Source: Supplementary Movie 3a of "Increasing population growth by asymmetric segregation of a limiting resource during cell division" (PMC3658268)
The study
The authors film single budding yeast (Saccharomyces cerevisiae) cells moved from rich medium to medium low in a transition metal such as zinc. They track growth and division of mother and daughter cells, and test how each copes with additional stresses.

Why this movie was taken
It belongs to the osmotic stress test. Cells, apparently the wild-type strain, were kept in low-zinc medium for 8.5 h in a microfluidic flow cell that holds them in a planar layer at 30 °C, then shifted to low-zinc medium with 150 mM NaCl and 1.2% Triton X-100. The frames are a single grey panel that looks like bright field, showing one colony and a few nearby cells; no fluorescent marker, cell label, clock or scale bar is visible. The general methods give one image every 6 min, but the interval for this movie is not stated, nor is where the shift falls in it.

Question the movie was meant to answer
How do individual cells of different size and position in the colony respond over time to the osmotic stress, if at all?

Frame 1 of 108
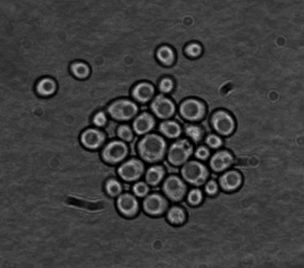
These budding yeast form a colony one cell thick, about thirty cells growing from shared ancestors, with a few separate cells nearby. Each cell holds its shape by turgor, water pressing the membrane against an elastic wall. Most contain one large, round vacuole, the darker disc inside brighter, denser cytoplasm. In yeast generally, this organelle stores zinc and buffers water and ions, so it matters both for the low-zinc medium and for the coming salt.

Mothers bud off smaller daughters, which normally must grow before dividing. The colony mixes large, vacuole-filled cells with much smaller ones, several wedged between big neighbours and probably daughters, though lineage cannot be read from one frame. Clear small buds are scarce, which would fit slowed division under low zinc but does not prove it.

Salt at 150 mM should draw water out within minutes. In other work, yeast then activate the Hog1 kinase, retain glycerol and recover volume; Triton X-100 adds stress on membranes. The test is whether size or position alters that response.

Most cells now look intact, plump and smooth-edged, with no general shrinkage. One small interior cell is already grainy without a clear vacuole, and a larger neighbour carries a dark inclusion. Whether the shift has begun is unknown.

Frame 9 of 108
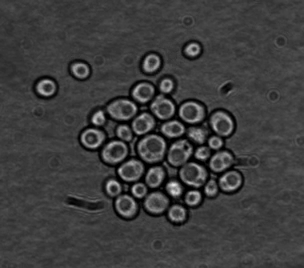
One large cell in the lower part of the colony has abruptly lost water and probably died, while almost all its neighbours keep their volume. Its vacuole went first: the clear disc faded into mottled contents over several frames while the cell stayed full-sized. Then, within two frames, the cell collapsed to roughly half its projected area, leaving a compact, bright body whose contents are now denser and more refractile. That order suggests the vacuole membrane failed, then the plasma membrane leaked and turgor vanished. In other yeast work, vacuole rupture spills acid and proteases into the cytosol and can precede lysis. Extreme osmotic shrinkage is an alternative, but it would have to strike this cell alone.

The large cell beside it is now losing its vacuole outline too, and may follow. The grainy interior cell stays grainy without collapsing. With no colony-wide shrinkage, these frames still do not show when the salt arrived, and being large did not protect this cell.

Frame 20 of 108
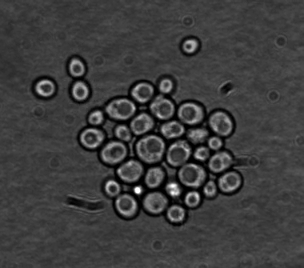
A second cell has now collapsed and probably died: a small one at the colony's lower edge, close to the first casualty. It kept its outline and vacuole until, within about two frames, it shrank to a tiny, highly refractile body that has not recovered. Sudden membrane failure with loss of turgor and water would explain this. A cell tilting out of focus is less likely, since its neighbours stay sharp. Here no fading of the vacuole preceded the collapse, so the sequence in the first cell is not a general rule.

The large neighbour with the blurred vacuole remains full-sized, so that change need not mean imminent death. The inclusion-bearing cell has lost its dark body but kept a clear vacuole, probably by remodelling or moving the contents.

Other cells hold their volume, and none clearly buds. The loose cell above the colony was displaced, probably by flow. Losses now include one large and one small cell, too few to link survival to size.

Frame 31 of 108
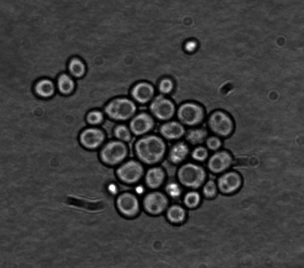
Three more cells have lost their turgor and probably died, each collapsing on its own schedule while its neighbours stayed plump. A small cell at the lower left edge, already slightly smaller than at the start, collapsed within a single frame to about two fifths of its projected area, beside the earlier small casualty. The isolated cell above the colony then grew denser around a still-visible vacuole before condensing into a bright body, so contact with dying neighbours is not required. Last, a large interior cell shrank into a mottled remnant. It kept a clear vacuole until two frames before, and its contents turned speckled at full size just before the collapse, a short echo of the first casualty.

Osmotic water loss alone should shrink all cells together. These scattered, irreversible failures fit better with membranes giving way once each cell's own tolerance is exceeded, perhaps with Triton contributing. Large cells leave mottled remnants and small ones compact beads, probably because disrupted vacuole makes up more of a large cell.

The long-grainy interior cell stays grainy without collapsing or forming a clear vacuole; it looks paler here, but so do the intact cells around it, so this is not evidence of leakage. The five collapsed cells include large and small, edge, interior and isolated cells, so neither size nor position yet predicts survival.

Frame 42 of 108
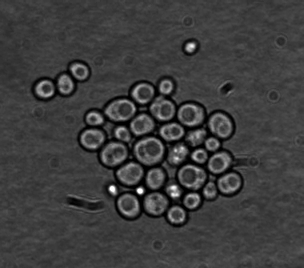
The survivors are holding their turgor and growing slowly: no further cell collapses over this interval, so the deaths came in a scattered run rather than at a steady pace. Since the start, most survivors have gained several per cent in projected area, and some neighbours of the large interior casualty have edged slightly into its space. No clear bud appears, so they enlarge without visibly dividing. The four smaller or earlier remnants stay condensed, while the interior one widens a little as it pales, more like loosening debris than recovery.

Inside the living cells, the vacuoles change. The large cell above the first casualty now carries small extra compartments beside its main vacuole, and a cell near the upper edge also looks more subdivided. In other yeast work, salt makes vacuoles fragment within about 10 minutes, fitting membrane surface to a reduced volume, and they later regain their normal shape (PMC3562189). Such a brief, synchronous response is not what these unsynchronised, lasting changes look like, so ordinary fission or lobes rotating through focus are as likely. The largest interior cell keeps one dominant vacuole.

The grainy interior cell remains coarsely mottled, and the blurred large cell remains full-sized.

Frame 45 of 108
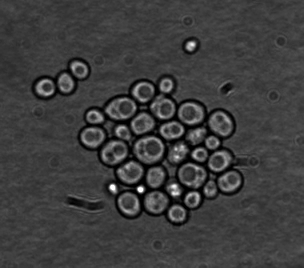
The survivors are still keeping their turgor and remodelling their vacuoles, with no new collapse, regrowth of a collapsed cell or clear bud. The small compartments beside the main vacuole persist in the large cell above the first casualty, and the largest interior cell has a similar cluster. Their persistence makes a passing focus effect less likely and fits separate small vacuoles or lobes, though it does not prove that salt caused fission.

In the large cell with the blurred vacuole, dark patches shift position from frame to frame while the cell stays full-sized. Its vacuole may therefore be divided into small, moving compartments rather than ruptured, which weakens my earlier reading of it as a cell about to fail. The lobes in the cell at the upper right edge also rearrange, probably by vacuole movement or rotation, while cell outlines barely change. So internal organisation is changing without detectable volume loss.

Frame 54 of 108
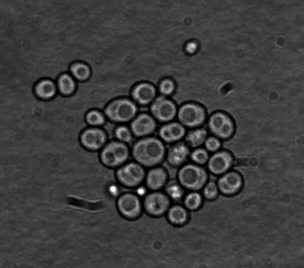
The survivors keep their turgor and go on enlarging slowly while their vacuoles reorganise in different directions from cell to cell. In the large cell above the first casualty, the small compartments beside the main vacuole gradually become indistinct, leaving one dominant round vacuole with a narrow crescent at its side. The largest interior cell also loses most of its satellite cluster, though a faint compartment remains. Meanwhile the cell at the upper right edge resolves into two distinct rounded lobes, and a cell at the left edge looks more subdivided.

Vacuole membranes undergo both fission and fusion in yeast, so each cell is probably shifting that balance on its own, although compartments could also have moved out of focus. This mixed pattern is a further reason to doubt a shared, salt-driven fragmentation.

In the large cell with the blurred vacuole, a dark patch keeps moving near the centre without loss of volume, so the cell is still not collapsing. No further cell collapses, no clear bud emerges, and the five collapsed cells do not recover. By now the typical survivor has gained nearly a tenth in projected area since the start: survival continues with slow growth but no visible division.

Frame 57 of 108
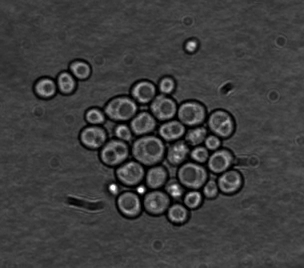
The two-lobed vacuole in the cell at the upper right edge has abruptly lost its order, though the cell has not lost its turgor. Both lobes stay distinct until one frame ago; now the upper one is mottled, and a bright, refractile streak lies beside what remains of the lower one. The cell outline is still full-sized, so the plasma membrane probably still holds. A break in the vacuole membrane, letting its contents mix with cytosol, would explain such a sudden change and recalls the first casualty before it collapsed. Rapid fission or rotation of the lobes is an alternative, and the long survival of the cell with the blurred vacuole warns against calling this death yet.

In that blurred cell, the dark central patch gives way to a rounded, more refractile body, perhaps condensed material or a moving organelle, again without shrinkage. The other cells keep their volume, with no clear bud and no new collapse.

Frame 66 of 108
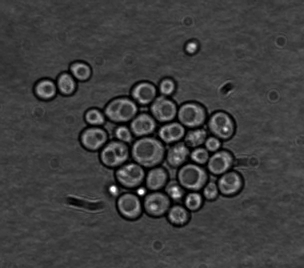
The survivors are still merging and reshaping their vacuoles without losing turgor. In the largest interior cell, a round vacuole with fainter material beside it gives way, within about two frames, to one wider, oval vacuole that then persists. Fusion of neighbouring compartments would explain this, although a vacuole shifting into focus could contribute. The large cell above the first casualty likewise loses its remaining side compartment and keeps one broad vacuole. The medium-sized cell just above the largest one goes the other way, now showing two lobes.

The upper right edge cell corrects my last note: its vacuole probably did not rupture for good. After several mottled frames, a clear round vacuole stands in the upper half, with a compact, refractile body beside it, perhaps a lipid droplet or condensed material. Fission and refusion fit better than lysis.

The blurred cell keeps its refractile body and full size. No cell newly collapses or clearly buds, so vacuole disorder alone is a poor predictor of death.

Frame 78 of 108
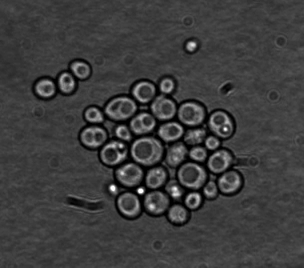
The survivors keep rearranging their vacuoles, each in its own direction, with turgor intact. The left-edge cell goes from one broad vacuole to two side-by-side lobes, while the medium-sized two-lobed cell on the other side of the largest cell, toward the grainy one, comes to show one. Vacuole fission and fusion would explain both, though rotation of lobes could contribute. The wide, oval vacuole I read as a lasting fusion in the largest cell does not persist: a round vacuole again has a crescent-shaped compartment beside it, so they may have been overlapping rather than fused.

A refractile body also appears in the smaller compartment of the large cell left of the largest one, then stays there, shifting slightly. In the upper right edge cell, the older body now sits within a second, clear compartment. These are probably particles inside vacuoles, perhaps polyphosphate or engulfed material such as lipid droplets, but brightfield cannot identify them.

No further cell collapses or clearly buds, and the survivors' slow enlargement pauses over this interval, so internal membrane traffic continues without visible growth.

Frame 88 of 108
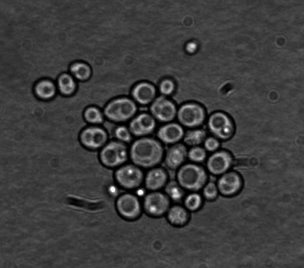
The survivors keep their turgor while organelles keep moving inside them. In the large cell at the lower left, just above two collapsed beads, a small refractile body travels gradually from the left side of the vacuole toward its top. Slow, consistent movement around the vacuole's margin would fit a lipid droplet or similar particle in the surrounding cytoplasm, though the vacuole itself could be turning. In the large cell left of the largest one, the refractile body and its small compartment shift together down the cell's side, supporting the idea that it is enclosed there.

In the upper colony, a cell with one main vacuole now shows several lobes, probably through fission or reorientation. The largest cell's vacuole becomes flattened on its lower side, with a thin compartment beneath it, consistent with neighbouring compartments pressing on each other.

No further cell collapses, the five condensed cells do not recover, and no clear bud emerges. This continued internal motion suggests that these cells are alive but barely growing.

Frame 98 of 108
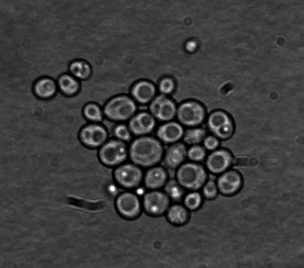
The survivors keep their turgor, and particle motion inside them now looks more like wandering than directed transport. In the large cell above the two collapsed beads, the refractile body moves from the top of the vacuole back toward the cell's left side. This reversal corrects my picture of consistent travel around the margin: a lipid droplet or vacuolar particle drifting in a confined space, or a vacuole rocking back and forth, fits better.

In the large oval cell at the upper left, the vacuole stays in two parts but rearranges: one lobe stretches into a long, slanting compartment that comes to lie over the rounder one, probably as the lobes turn or press past each other. In the detached trio, the upper cell's single clear vacuole gives way to several small dark compartments. The middle cell turns to a new orientation at about the same time, so rotation of the upper cell could explain this as well as fission.

No further cell collapses, none of the five recovers and no clear bud emerges. The survivors are only slightly larger than ten frames ago but about a tenth larger than at the start, so survival with slow growth and no visible division continues in large and small cells alike.

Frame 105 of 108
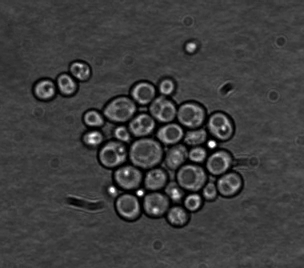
Cell death has resumed: two more cells have abruptly lost turgor and probably died, ending a long stretch in which no cell collapsed. The left-edge cell keeps its two vacuole lobes until one frame before it condenses into a small, elongated, refractile body. Soon afterward, the small cell below the upper right edge cell shrinks within two frames into a bright bead. Neither regains volume. Plasma membrane failure fits this speed, and lobed vacuoles alone do not foretell it, since other lobed cells survive.

The delay corrects my impression that the deaths had come in one scattered run: survivors may slowly exhaust their tolerance, perhaps as salt, Triton and low zinc compound one another, though chance failure would look similar. The two dead cells lie on opposite sides of the colony, arguing against damage passing between them.

The small interior cell near the second casualty now shows two vacuole lobes, but keeps roughly its size. Of seven collapsed cells, some are large and some small, so size still does not decide survival.

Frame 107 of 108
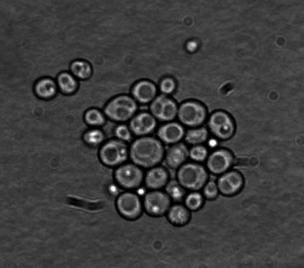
The survivors hold their turgor over this short interval: no further cell collapses, none of the seven collapsed cells regains volume, and no clear bud emerges. The two recent deaths have therefore not spread to the cells beside them, although two frames are too few to show whether this late run of deaths is over.

In the large oval cell at the upper left, the long vacuole compartment now bends into a crescent arching over the rounder one, and the pair stays distinct in consecutive frames. Two compartments that slide over and deform each other would explain this without fusion or new fission.

As the movie nears its end, most cells remain intact and typically an eighth or so larger in projected area than at the start, yet none has clearly budded. Growth without visible division could mean a cell-cycle arrest under low zinc, salt or both, which nothing here distinguishes. Death strikes individual large and small cells at different times. That fits variable tolerance of the combined stress, but without the shift time or an unstressed control, salt cannot be singled out.

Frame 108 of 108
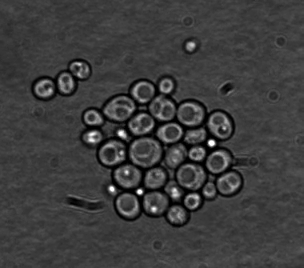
An eighth cell has abruptly lost turgor and probably died, so the late run of deaths is not over. The small cell wedged between the largest cell and the left edge of the colony still had a clear, round vacuole one frame ago. Now it is a compact, highly refractile bead at little more than half that projected area, as expected if its plasma membrane failed and water escaped. It had warned of this only faintly: while nearly all survivors enlarged, it did not grow, if anything shrinking slightly and becoming denser, although pressure from its growing neighbours could have done the same. Because the movie ends here, recovery cannot be ruled out, though none of the earlier collapsed cells regained its full volume.

This cell lies close to the recent left-edge casualty, which weakens my remark that death had not spread nearby. Yet other cells around both stay full-sized, so shared local damage remains only a guess.

Two of the three late casualties are small and had not grown, but the third was a larger cell that had grown normally, and many small cells survive. Most of the colony ends intact, larger and without clear buds: individual failures, not a synchronous response.

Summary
Each yeast cell keeps its shape because turgor presses its membrane against an elastic wall, while its vacuole stores ions and buffers water. The colony began as about thirty intact cells plus four loose ones, most with one large vacuole (frame 1). Five cells lost turgor separately between frames 8 and 31, three in the colony's lower part, one in its interior and one isolated. None collapsed for the next 69 frames; three more did at frames 101, 102 and 108. Each lost much of its projected area, mostly half or more, in one frame, and none regained it, which fits plasma membrane failure and death.

Survivors rearranged their vacuole compartments by fission, fusion or rotation through focus, and several gained refractile bodies. They also grew: typical projected area rose 6–8% by frame 42, roughly 10% by frame 57, paused until about frame 88, and ended 12–14% up (a fifth for the largest cell). No clear buds appeared. If frames are 6 min apart, frame 31 is about 3 h in and the movie lasts about 10.7 h.

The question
Partly. Individual cells differed: eight of 34 collapsed at scattered times, while the rest stayed intact, mostly enlarging without clear budding. Size did not clearly predict the outcome: five of the smaller half died and three of the larger half. The movie's caption calls the imploding cells mostly daughters; small cells are probably daughters, but these frames carry no lineage labels and eight deaths are too few to test a size effect. Casualties lay at the edge, in the interior and outside the colony, and similar cells survived beside them. No colony-wide shrinkage marks the salt's arrival. In other work 400 mM NaCl removes about 30% of cell volume at once and recovery takes tens of minutes, with loss roughly proportional to salt (PMC3835318). A loss near a tenth at 150 mM should show as a dip, so the shift probably precedes frame 1, if frames are minutes apart. Without an unstressed control, salt, Triton and low zinc cannot be separated.

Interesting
1. Living cells enlarged without clear budding. This could be late volume recovery or, more likely over so long a rise, growth during cell-cycle arrest. I am confident of the enlargement, less of the cause. A cell-cycle marker such as Whi5, a known shift time and hog1 mutants could test this.

2. Small casualties tended not to grow before collapse. The two late ones stayed level or shrank slightly while survivors gained more than a tenth, and one early one had lost about 6%; two large casualties had grown normally. Failing growth may mark weakened small cells, though crowding could also hold them back. I am moderately sure. Tracking growth with lineage and propidium iodide in many colonies would test it.

3. Deaths came in two groups separated by a long pause. Early sensitive cells and later exhaustion of survivors could explain this, but chance could too. I am sure of the timing, unsure of the cause. Many colonies, with salt and Triton given separately, would test it.

4. Refractile bodies became conspicuous in several survivors by frame 98. They might be lipid droplets, polyphosphate or engulfed material. I am confident they appeared, not what they are. BODIPY, a polyphosphate stain and FM4-64 could identify and place them.

